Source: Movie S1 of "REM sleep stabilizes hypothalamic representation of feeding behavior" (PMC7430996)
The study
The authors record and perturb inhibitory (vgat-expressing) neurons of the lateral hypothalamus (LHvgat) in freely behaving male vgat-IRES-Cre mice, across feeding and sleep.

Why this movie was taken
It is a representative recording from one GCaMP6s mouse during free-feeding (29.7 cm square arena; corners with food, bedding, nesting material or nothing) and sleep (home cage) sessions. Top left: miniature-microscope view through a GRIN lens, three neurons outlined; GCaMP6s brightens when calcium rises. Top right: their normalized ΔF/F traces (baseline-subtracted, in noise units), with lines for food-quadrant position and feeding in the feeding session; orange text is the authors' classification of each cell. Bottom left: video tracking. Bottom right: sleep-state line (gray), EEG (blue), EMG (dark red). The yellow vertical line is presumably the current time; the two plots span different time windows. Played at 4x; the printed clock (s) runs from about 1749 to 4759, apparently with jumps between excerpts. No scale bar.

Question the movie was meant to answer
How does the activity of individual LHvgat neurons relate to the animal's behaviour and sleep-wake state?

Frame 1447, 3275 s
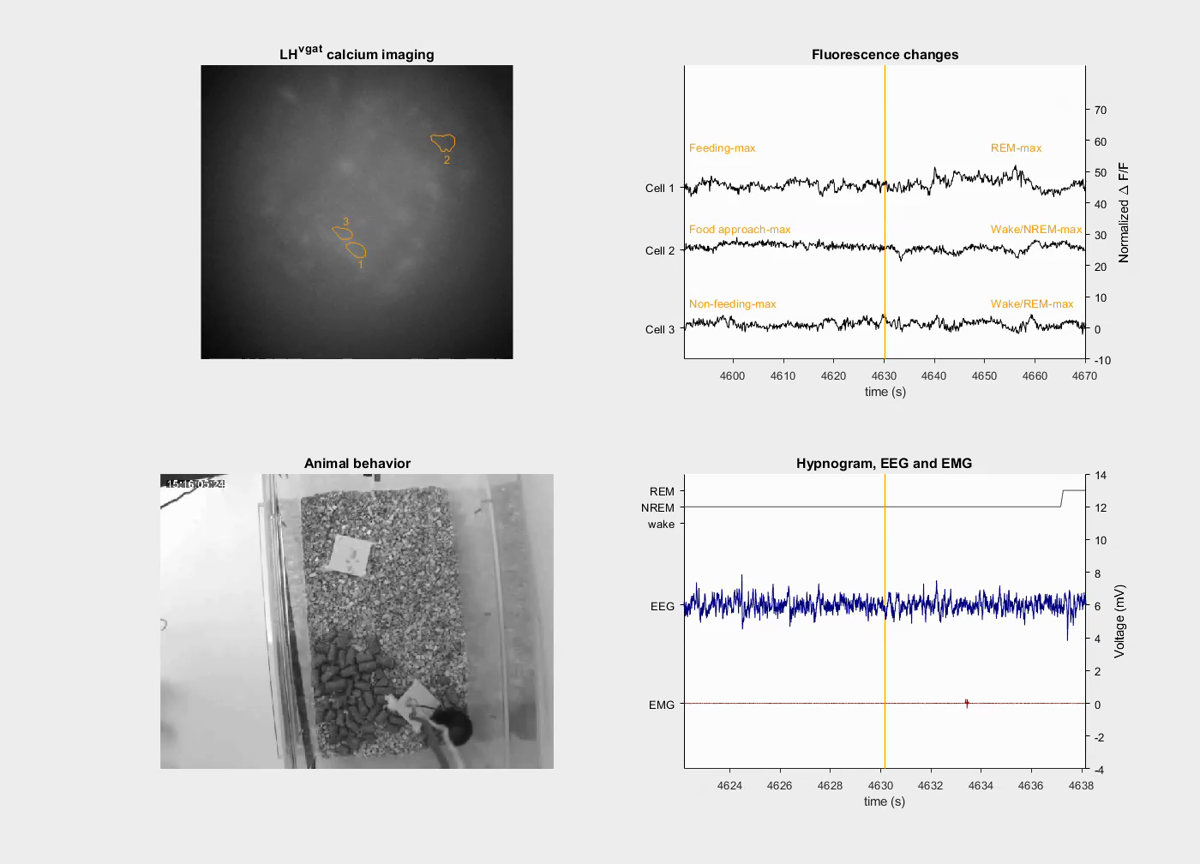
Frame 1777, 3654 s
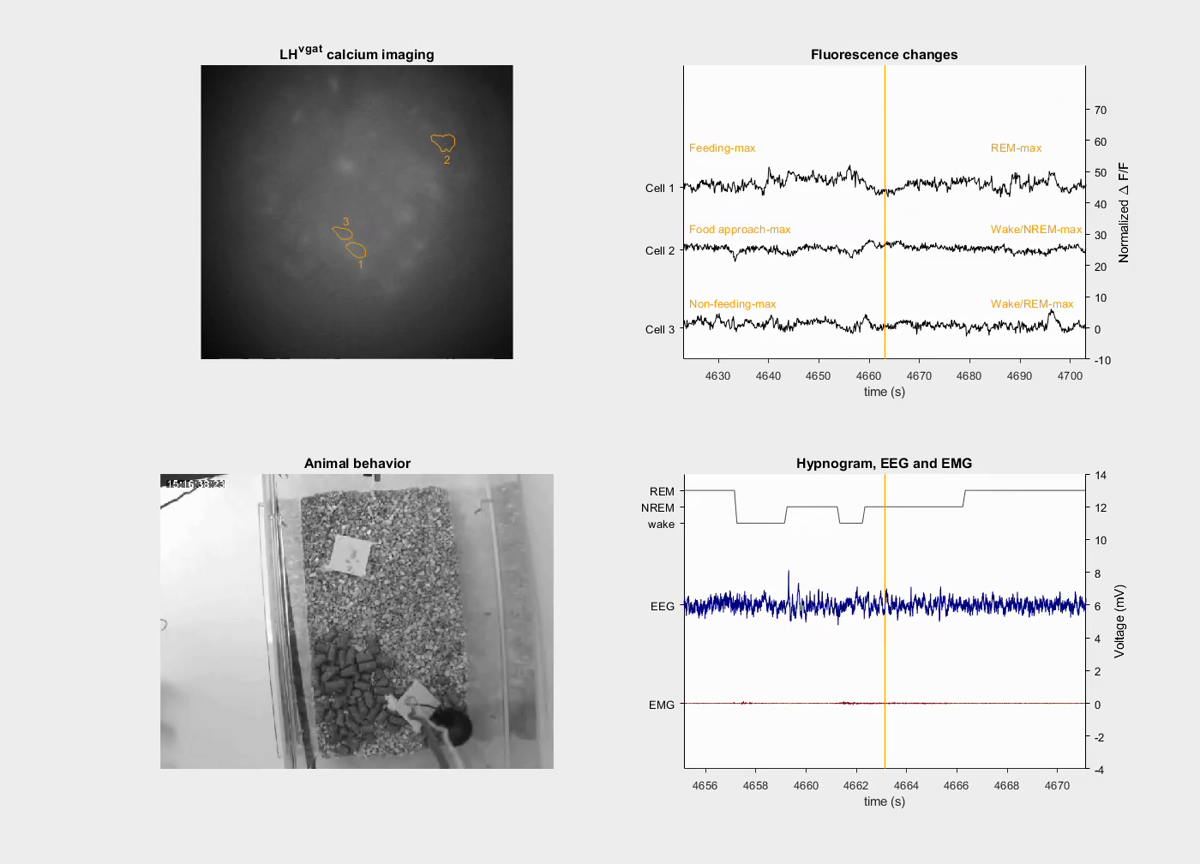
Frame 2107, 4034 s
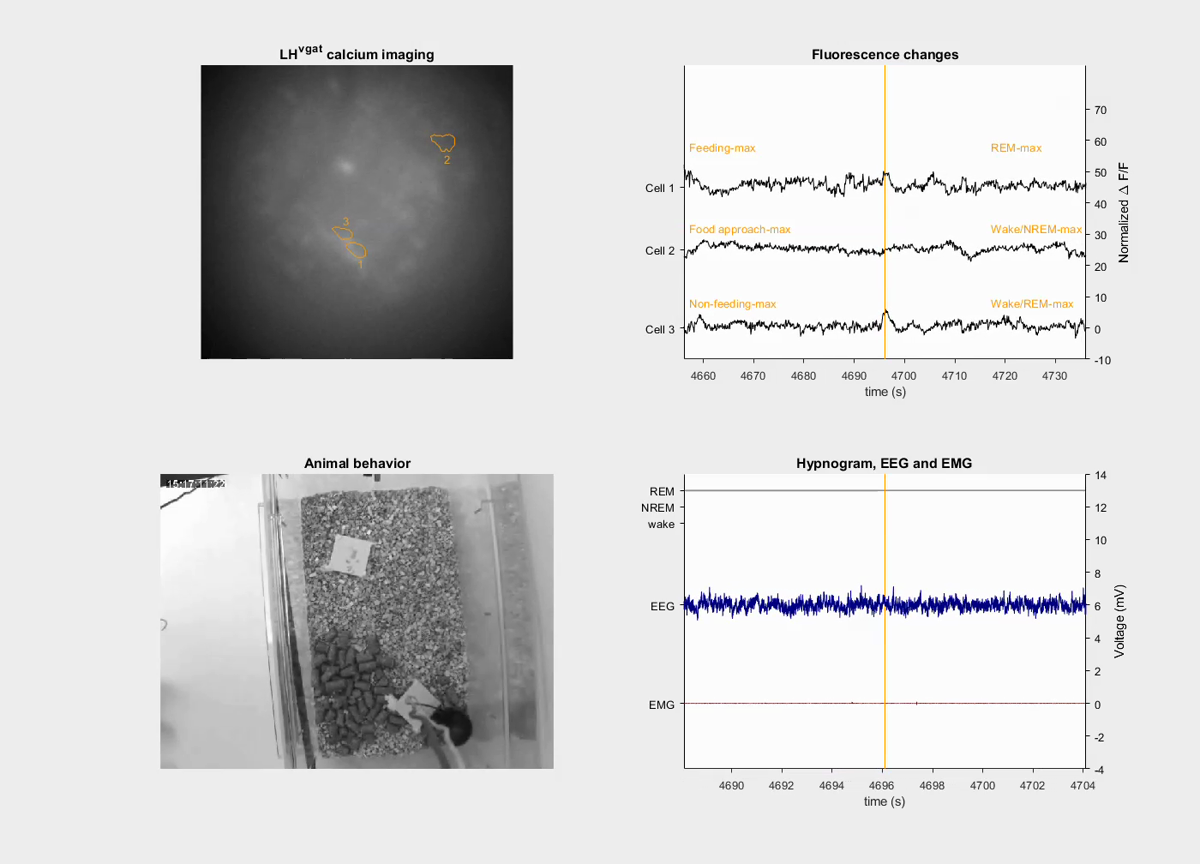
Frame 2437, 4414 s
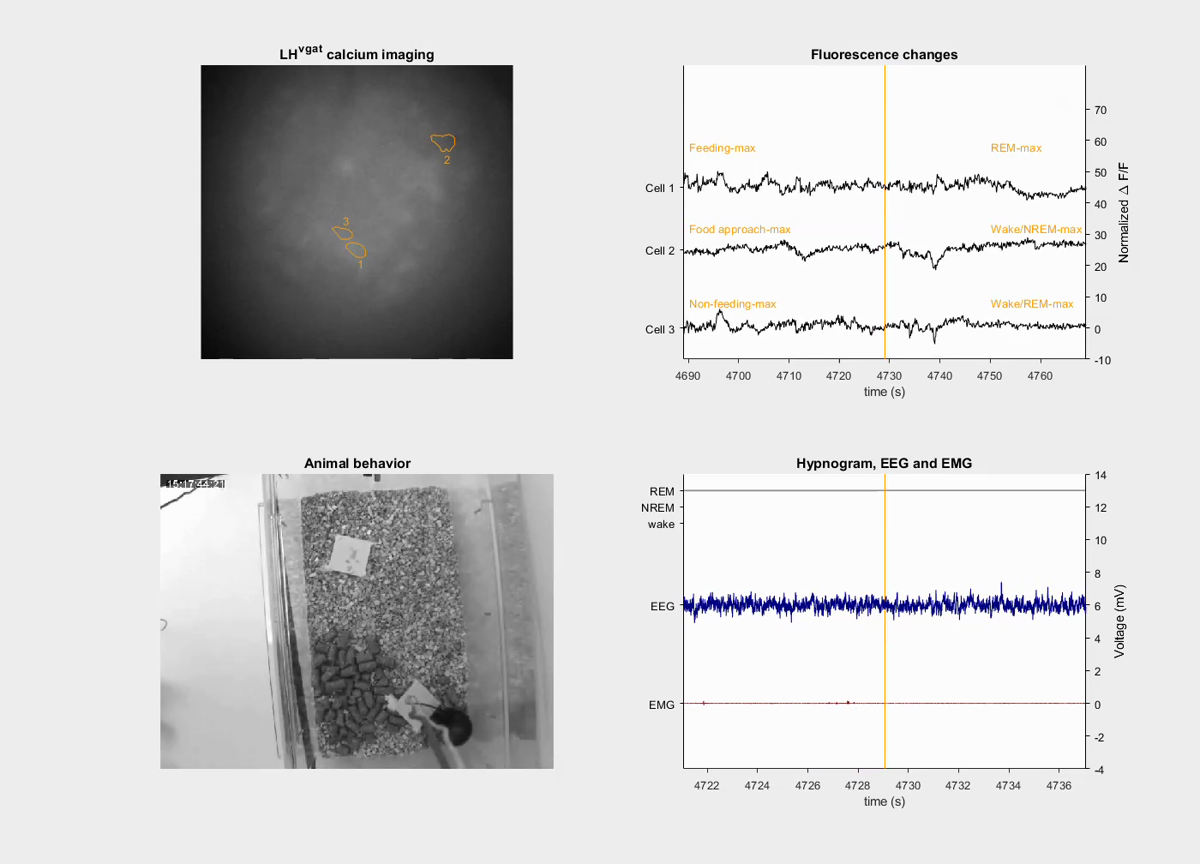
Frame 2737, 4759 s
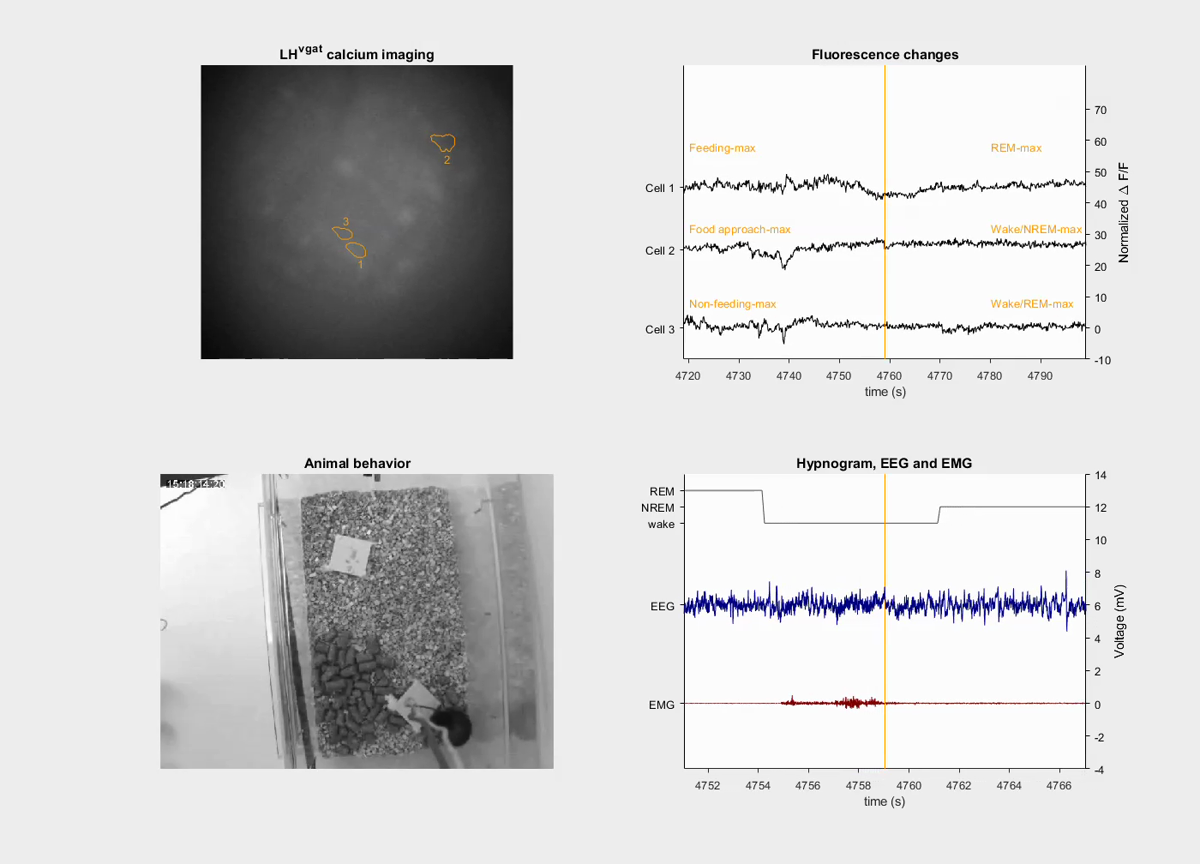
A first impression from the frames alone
Cell 2's sleep trace is the field's mirror image, which may affect its wake/NREM-max label. Seen: cell 2 dips repeatedly when the field flares (early dip, late first REM, about 4713 s and 4739 s) and rises when it dims, with the trace about 3 s ahead of the view. Inference: over-subtracted background would lower the trace in any state with bright neuropil. Because the field is brightest in REM here, it would generate an apparent wake/NREM preference without any change in the cell. Genuine inhibition by active neighbours remains possible.

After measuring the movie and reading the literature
One "cell" trace in sleep mirrors background glow
In the one sleep excerpt of this movie, the trace of one of the three example "neurons" is almost the upside-down brightness of the whole picture, and the raw light at that cell's outline rises when its big dips occur, which points to an image-subtraction error; why it arose, and whether it decided the cell's published sleep label, is untested.

The movie shows three lateral hypothalamic inhibitory neurons as examples of single-cell behaviour in feeding and sleep. This report concerns one of the three, in one sleep excerpt of one mouse. The raw recording was not available, so the authors' extraction could not be repeated.

In feeding, cell 2 is a real local source: its trace fits light inside its outline (r 0.84), and with the common glow removed the best-matching spot is still there.

In sleep, its trace is nearly the inverse of whole-field brightness (r about -0.95) once a 3.2-s offset between trace and picture is allowed for. Both halves agree, and shifted signals reach only -0.30. Cells 1 and 3 do not do this. Counting events is less telling: 9 of 13 flares meet a cell-2 dip, above its null, but the other cells' frequent dips give the same number within theirs.

The key test is the outline itself. At 5 of 5 large dips its raw light goes up, and at 16 of 17 detected dips it stands above its flanks. After the surround is allowed for, nothing local follows the trace (r 0.036, null +-0.13), although a signal of 0.1 grey per trace unit would have given 0.35. The same test picks up cell 3 in sleep, but not securely cell 1. A truly inhibited neuron should leave a local deficit. Subtracting a little too much surround instead produces the displayed falling trace and the wake/NREM-high ordering.

Why it happened is open. Tissue moved between sessions, and cell 2's light per unit surround fell from 1.04 to 0.91; using the feeding value predicts its sleep trace at r 0.85. But cell 3's gain fell too and its trace is not mirrored. A gain change is therefore at best part of the cause.

The label is doubtful, not disproved. Background brightness alone gives a wake/NREM pattern here, but the wake bouts shown are shorter than the authors' minimum. Thirteen of 15 such cells sit in a cluster with low REM activity; I did not test whether any other cell shares the fault. The label is 3% of cells, and with food approach under 1%, so nothing here bears on the paper's REM conclusions.

Negative transients after subtraction are known (FISSA), and the extraction paper warns of background errors. What remains is a caution about one showcase trace and a display offset.

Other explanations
1. Real inhibition of cell 2 by active neighbours, about 5%. For: it is a real local source in feeding; partial r of local contrast with the trace given ring and field is 0.11, and local contrast is 0.33 grey lower at the lowest 5% of the trace. Against: simple local r 0.036 inside its null, where 0.1 grey per unit would have given 0.35; raw light is 10.7 grey ABOVE mean at those times. Untested: re-extraction.

2. The cell is silent in sleep and the algorithm filled its trace with residual background. Same artefact class, not separable here from the favoured account; included in the 90%.

3. Motion, focus or bleaching within the session, about 2%. Against: no whole-pixel drift in 13 of 13 time blocks; the events are transient and field-wide. Focus changes were not measured separately.

4. Display rescaling makes the flares, about 2%. For: corner follows field (0.78). Against: corner SD only 0.45 grey, and the separately plotted trace carries the same events inverted.

5. Chance or chosen lag, <1%. Against: lag agrees in both halves; null minimum -0.30.

Separate fault: trace and image are 3.2 s apart in sleep but within about 0.25 s in feeding. Which clock is wrong is unknown, and it cannot invert a trace.

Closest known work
Nearest: PMC5823956 (FISSA), opened in passages. Same: subtraction can give negative signals, and negative transients are shown in simulation. Left as new: only that a published example cell appears to show it, and that its sleep label may be exposed.

- PMC5871355 (CNMF-E, the source's method), opened in passages. Same: any small background error can severely corrupt the cell signal. Differs: inverted traces after a session change not shown in those passages.
- PMC7384547 (CNMF-E curation), opened in passages. Same: good footprints can carry poor traces. Differs: no mirror, no sleep labels.
- PMC8815790 (TUnCaT), opened in passages. Same: background contamination. Differs: mainly false positive transients.
- PMC7946974 (LH GABA photometry), opened in passages. Same: population signal highest in REM, so a bright field in REM is expected. Differs: no single cells.
- PMC8019804 (miniscope sleep review), opened in passages. Cites the source; artefact not in the passages read.
- PMC4773416 (pons imaging), search result only, not opened.

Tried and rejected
- Event counting as the main proof: too weak. 9 of 13 flares for cell 2, but also 9 of 13 for cells 1 and 3 by their more frequent dips.
- Gain change as a sufficient cause: cell 3's gain falls too without a mirrored trace; lowered from 60% to 45%.
- Zero-lag comparison: r about -0.30 only.
- Whole-frame registration: zero shift, dominated by fixed vignette; an earlier run failed.
- ROI moved 13 px to follow tissue: ROI still about -0.94 with the trace.
- REM as direct cause: a -3.0 dip lies in NREM.
- Gain without the cell's own trace as covariate: larger gap, not used. The end of a check failed; its null test was rerun in a check.
- Searches found no paper with this exact case.

